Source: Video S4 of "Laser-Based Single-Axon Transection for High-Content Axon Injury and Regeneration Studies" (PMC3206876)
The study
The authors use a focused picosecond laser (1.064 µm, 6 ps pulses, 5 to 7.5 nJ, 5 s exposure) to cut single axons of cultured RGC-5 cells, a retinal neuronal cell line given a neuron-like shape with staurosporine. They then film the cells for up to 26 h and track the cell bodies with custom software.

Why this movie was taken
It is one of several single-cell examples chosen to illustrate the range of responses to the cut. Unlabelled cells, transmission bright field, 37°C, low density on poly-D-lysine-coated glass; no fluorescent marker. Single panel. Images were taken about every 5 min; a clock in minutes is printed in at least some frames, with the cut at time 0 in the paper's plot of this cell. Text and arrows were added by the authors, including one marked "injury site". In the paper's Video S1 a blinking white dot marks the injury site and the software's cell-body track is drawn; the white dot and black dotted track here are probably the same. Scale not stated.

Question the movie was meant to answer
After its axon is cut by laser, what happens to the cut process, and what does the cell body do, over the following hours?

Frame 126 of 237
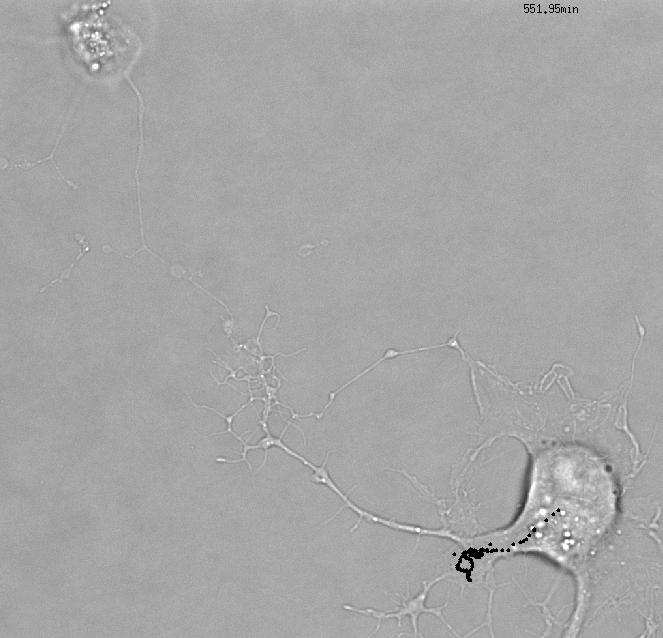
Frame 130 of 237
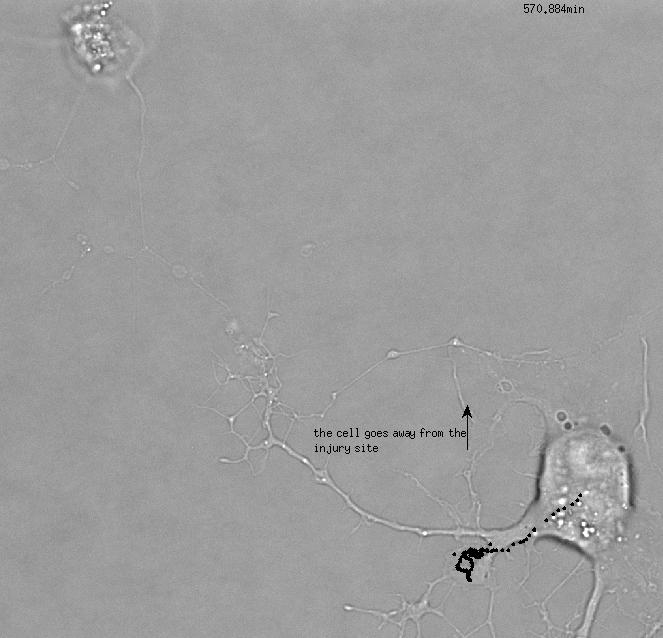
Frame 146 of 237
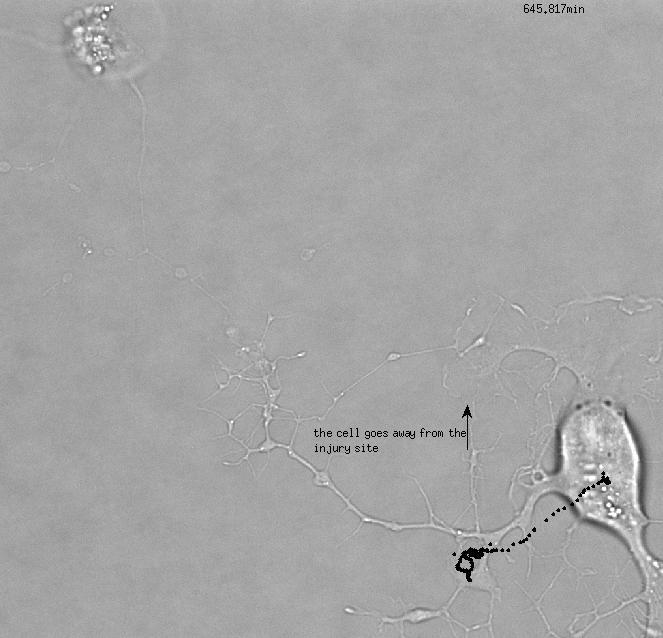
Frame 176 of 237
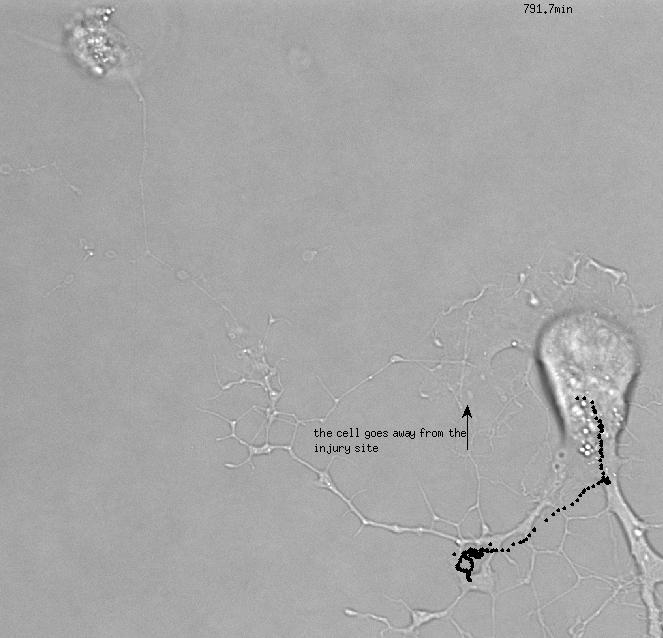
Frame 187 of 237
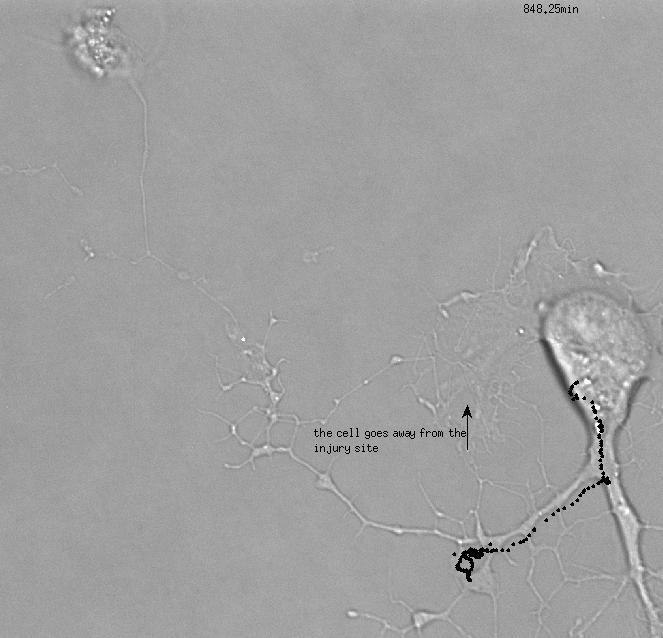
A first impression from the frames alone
A strand left behind by the migrating body is later reused as a conduit for cytoplasm. Seen: the web at the tail narrows to a branched strand as the body leaves (frames 126-142) and stays in place. From about frames 196-203 a thick packet fills a branch with the same root and nearly the same line, and by frames 216-237 this is the continuous link to the new neurite. This second case of path reuse is independent of the looping branch: it was made by migration, not by the cut. Inference: retraction fibres stay open enough to refill hours later and let the cell build new processes along its own trail.

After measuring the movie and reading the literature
A new neurite grows down an old strand
In one filmed cell, a thin strand left standing on the glass beside the old tail was, about five hours later, overgrown by a flat tip from the cell's new process, which reached the tail and formed a thick link; whether the strand steered it was not tested.

This is one event in one cell. The tests that would show a cause, severing the strand beforehand and passing dye across it, cannot be run on the movie. The one comparison available, with neighbouring strands, is mixed: of three strands joining the web to the tether, one gained a lasting thick process, one thickened briefly and one did not.

When the cell leaves, its flat margin tears into a web of fibres beside the tail. The strand first seen at frames 126-132 is not the final one: its upper part breaks up at 133-139 and is rebuilt at 140-144. From then to about frame 204, roughly five hours, a strand is traceable on nearly one line in kymographs and in a drift-corrected trace (contrast 11-28 against at most 4 on empty glass). The reader's refutation, loss or displacement at frames 170-196, does not occur. A bead slides down the strand at 154-164, so it is not inert.

The thick material comes from the other end than the root. The flat tip of the new side neurite touches the strand at about frames 193-198 and thickening moves down it, y 480 at frame 202 to y 512 at 214, about 0.08 um/min on an inferred scale. At 203-210 the strand is one edge of a sheet, with a separate ruffle and a gap beside it. They merge at 210-213, and the old tail is reached at about 215-217. This looks more like a growth cone merging with a strand than cytoplasm entering a tube, though the strand brightens before the sheet passes and some internal filling is possible.

Against guidance: the ruffle crosses glass beside the strand, the line shifts by up to 16 px while thick, and only one of three strands was lastingly used. Fusion cannot be judged in bright field.

None of the four other movies repeats it in the frames sampled. S2 has a thinned original neurite that thickens again and a cross-strand that zips away instead; S1, S3 and S5 show no case.

The paper gives only soma motion and loss of the cut process for this cell; Figs 2, 6 and 7 do not show the event. The nearest opened paper describes daughter cells respreading along retraction fibres; lamellipodia advancing along filopodia are also known. What is left is a new setting for a known kind of behaviour, of modest interest.

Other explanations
1. Internal refilling of an open tube (the reader's inference): about 15% as the main cause. For: bead sliding at frames 154-164; line A brightens from 11 at frame 186 to 20 at frame 194 while still only 1-2 px wide, before the sheet passes, although focus varies. Against: sheet with a gap beside the strand, and a slow front. Test needed: cytoplasmic dye; not possible here.
2. Chance, the lamella would have gone there anyway: within the descriptive claim it cannot be separated from guidance; about 30-40% as the reason for the shared path. For: 1 of 3 strands, and the ruffle crosses bare glass. Against: the sheet edge lies on the strand for about 8 frames and narrows onto it.
3. Drift, focus or overlay artefact: under 2%; the drift-corrected trace and empty-glass controls exclude it. Focus does change contrast and limits brightness comparisons.
4. A known growth-cone-like actin wave: overlaps in form and widening, but published waves move at 2-3 um/min from soma to tip in an existing neurite, about 25 times faster.

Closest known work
Nearest: PMC7614879 (opened, passages), which states that daughter cells respread along retraction fibres into the mother's footprint. Same: fibres left by a withdrawing edge are followed by later re-extension. Differs: mitosis in non-neuronal cells, many cells; here 1 neurite lamella hours after migration, guidance untested.
PMC4167701 (opened, passages): lamellipodium advances along a filopodium shaft in fibroblasts. Same: sheet growing along a thin membrane fibre of its own cell. Differs: new filopodium, minutes.
PMC8257581 (opened, passages): cells prefer their own footprint. Same: path memory. Differs: deposited matrix, whole-cell motion.
PMC4805541 (opened, passages): actin waves widen neurites. Differs in direction and speed.
LEFT AS NEW: only the setting, 1 staurosporine-treated RGC-5 cell scored non-regenerative, whose new neurite overgrew its own old strand and rejoined its old tail. Searches for this in neurons gave no direct match, but they match titles and abstracts only, so absence is weak evidence.

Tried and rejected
Phase correlation on patches with the static overlay returned zero shift; redone on clean patches. A ridge-versus-background test was void because its control band lay near the printed text; replaced by empty-glass controls. A texture-threshold front gave erratic rows; replaced by a width count, which failed at y 516-524 because the root is already bright. One script failed on a library argument. Packet starting at the root: rejected by row order. S2 lower-right thread: rejected as a full repeat. Strand B: contrast 5.5 at frame 202, 13.7 at 214, 4.3 at 226, 11.6 at 234, width at most 3.1 px, so rejected as a second lasting case; it was measured along one fixed line and the branch moves, so the numbers are rough. S1 and S3 rechecked, no repeat.

